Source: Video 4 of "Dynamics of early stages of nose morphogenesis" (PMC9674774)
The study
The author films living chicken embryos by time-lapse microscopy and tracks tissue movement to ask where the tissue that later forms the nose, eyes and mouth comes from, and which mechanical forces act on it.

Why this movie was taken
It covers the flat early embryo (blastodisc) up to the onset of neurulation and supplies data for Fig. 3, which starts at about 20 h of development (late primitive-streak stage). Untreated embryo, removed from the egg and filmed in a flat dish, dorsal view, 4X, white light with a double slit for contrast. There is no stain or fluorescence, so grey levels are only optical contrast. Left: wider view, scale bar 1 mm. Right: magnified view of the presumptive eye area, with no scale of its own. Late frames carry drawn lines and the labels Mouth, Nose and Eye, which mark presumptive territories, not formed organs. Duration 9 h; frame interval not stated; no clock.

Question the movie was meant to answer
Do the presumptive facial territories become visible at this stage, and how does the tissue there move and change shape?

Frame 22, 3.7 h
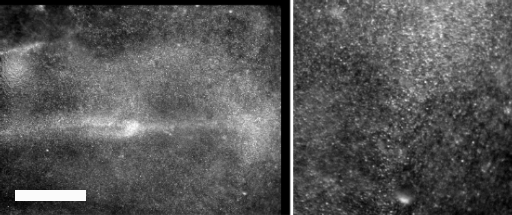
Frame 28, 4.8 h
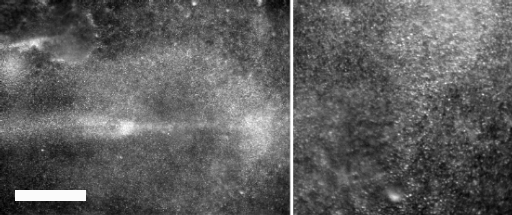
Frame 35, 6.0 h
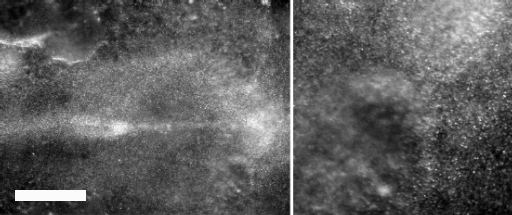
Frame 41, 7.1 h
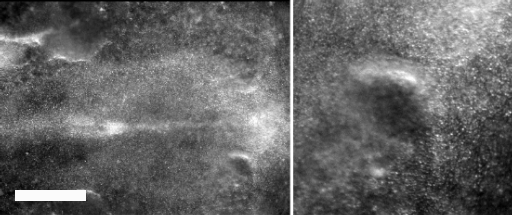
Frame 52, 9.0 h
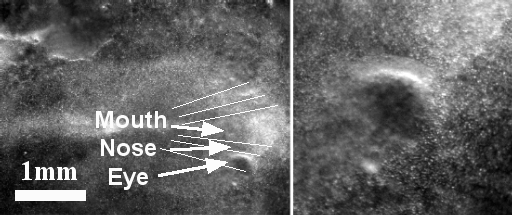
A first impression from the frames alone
The presumptive eye pocket may be a mesoderm or coelom structure rather than eye. Seen: a rounded dark pocket forms well lateral to the midline, at the headward limit of a smooth, coarsely mottled region, with fainter relief across the midline. Established: in chick at these stages the eye field is still part of the anterior neural plate and optic vesicles evaginate later, while spreading mesoderm, the mesoderm-free proamnion and the early coelomic (amniocardiac) spaces produce paired relief beside the forming head fold. Inference: the pocket could mark a mesoderm edge or early coelomic space that later lies near the face or heart. This would change the reading of the author's Eye label, which the movie alone cannot test.

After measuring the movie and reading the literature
Presumptive eye pocket looks like a neural fold
A dark pocket forms beside the midline at the head end of one chick embryo, and a similar-looking pocket in one other filmed embryo was taken up into the head's neural fold, so a fold is likelier than a body cavity, but no section or marker tests it.

What cannot be tested comes first: no section, marker or dye exists for this embryo, and its live frames end at 45, so the fate of its pocket was followed in 0 of 1 cases. The tissue layer and the cause remain inference.

The pocket itself is real. At the head end, a bright rim with a dark area lateral to it emerges near frames 31-35 and sharpens to frame 45, from no separate peak to 81 grey levels. It is a pocket on one of two sides. The other side carries a bright streak whose peak does not exceed the brightest background and which has no matching dark area. Both lines move toward the midline.

The first reader proposed a mesoderm edge or early coelom, partly from the coarse mottling. Fine speckle does fall behind the rim, by 55% in the enlarged panel at frame 35 and by 39% and 33% on the two sides in the left panel, and a granule there widens. Defocus can explain this without a second cell layer. The evidence is imperfect: values fluctuate and partly recover, a focus or stage jump falls at frames 25-26, and the headward side sharpens only on one side.

The best comparison is Video 2, one of five movies opened. It shows a similar smooth dark pocket with a bright medial rim. On the one side tracked in numbers, the rim ridge moves inward and merges with the bright neural fold by about frame 21. Lateral lobes that could be coelomic get their outline at about frames 36-45, although a diffuse outer band is already moving inward from frame 15. Videos 5 and 6 pass through head folding without a rounded pocket, which counts against a regular feature. That the two pockets are the same structure is judged from form and position.

The source paper shows the pocket in Fig. 3A and 3C as eye territory and says it rolls up. A fold fits this, since chick eye-field cells lie in the anterior neural plate (PMC4440930). That the outline is the eye-field boundary is untested. The objection that eye vesicles evaginate later does not exclude presumptive eye tissue here. Distances are uncertain twofold, because one bar is 1 mm in the movie and 500 um in Fig. 3A.

I put an early neural or head fold at about 65%, mesoderm or coelom at 15%, a handling artefact at 10%, and 10% unresolved. For these two embryos the finding is ordinary and largely already in the source paper. Transverse sections stained for Rax and a heart-field marker would settle it.

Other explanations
1. Mesoderm edge or early amniocardiac coelom: about 15%. For: lateral position at the head end; a space under the lifted sheet is not excluded by any test here. Against: the mottling can be defocus; in 1 of 1 comparison embryos the pocket rim joins the neural fold. Correction to my first version: the outer lines in Video 2 are two, not one. A diffuse band moves inward from y 64 to 163 (frames 15-33), overlapping the pocket in time, and the lobe outline near y 120 appears at frames 36-45. Only the latter is clearly later. That the lobes are coelomic is from general knowledge and shape, not tested.
2. Culture or handling artefact (blister, detachment, tilt): about 10%. For: dark pocket on 1 of 2 sides, focus jump, absence in Videos 5 and 6. Against: gradual over about 14 frames, streak opposite, similar form in Video 2.
3. Something else or unresolved: about 10%.
The author's eye reading is not exclusive of a fold: presumptive eye tissue can lie in one. That the pocket outline is the eye-field boundary is untested (0 of 1).

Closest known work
Nearest: PMC9674774 (source, opened): same pocket, same movie, labelled eye territory and said to roll up. PMC8993754 (passages opened; its Fig. 7 not viewed): text reports contraction and inward winding of an in-plane 'eye placode' at earliest neurulation; same reading, no tissue test. PMC4440930 (passages opened): cites chick fate maps placing eye-field cells in the anterior neural plate and Rax/Rax2 in the anterior neural region at head-fold stage; no such pocket. PMC3628928: dye maps from HH9-10, later. PMC5715676 and PMC7531155: passages opened, nothing on this pocket. What is left as new: only the link by form to the Video 2 pocket that joins the neural fold, and the scale conflict. Neither changes known biology.

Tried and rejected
Using the enlarged panel as a second view: it is a crop of the left. Using frames after 45: frozen. Speckle loss as proof of defocus: weakened, because it fluctuates, partly recovers and is not specific to the pocket in Video 2. My first version said speckle power more than halves on both sides; that holds only for the enlarged panel, the left panel gives -39% and -33%. My first version joined two outer lines of Video 2 into one; corrected under rivals. A maximum search on the upper side caught the midline edge at frame 28. A script crashed on scale-bar detection, so Video 2 distances are by eye. Video 9 as fate check: too late.

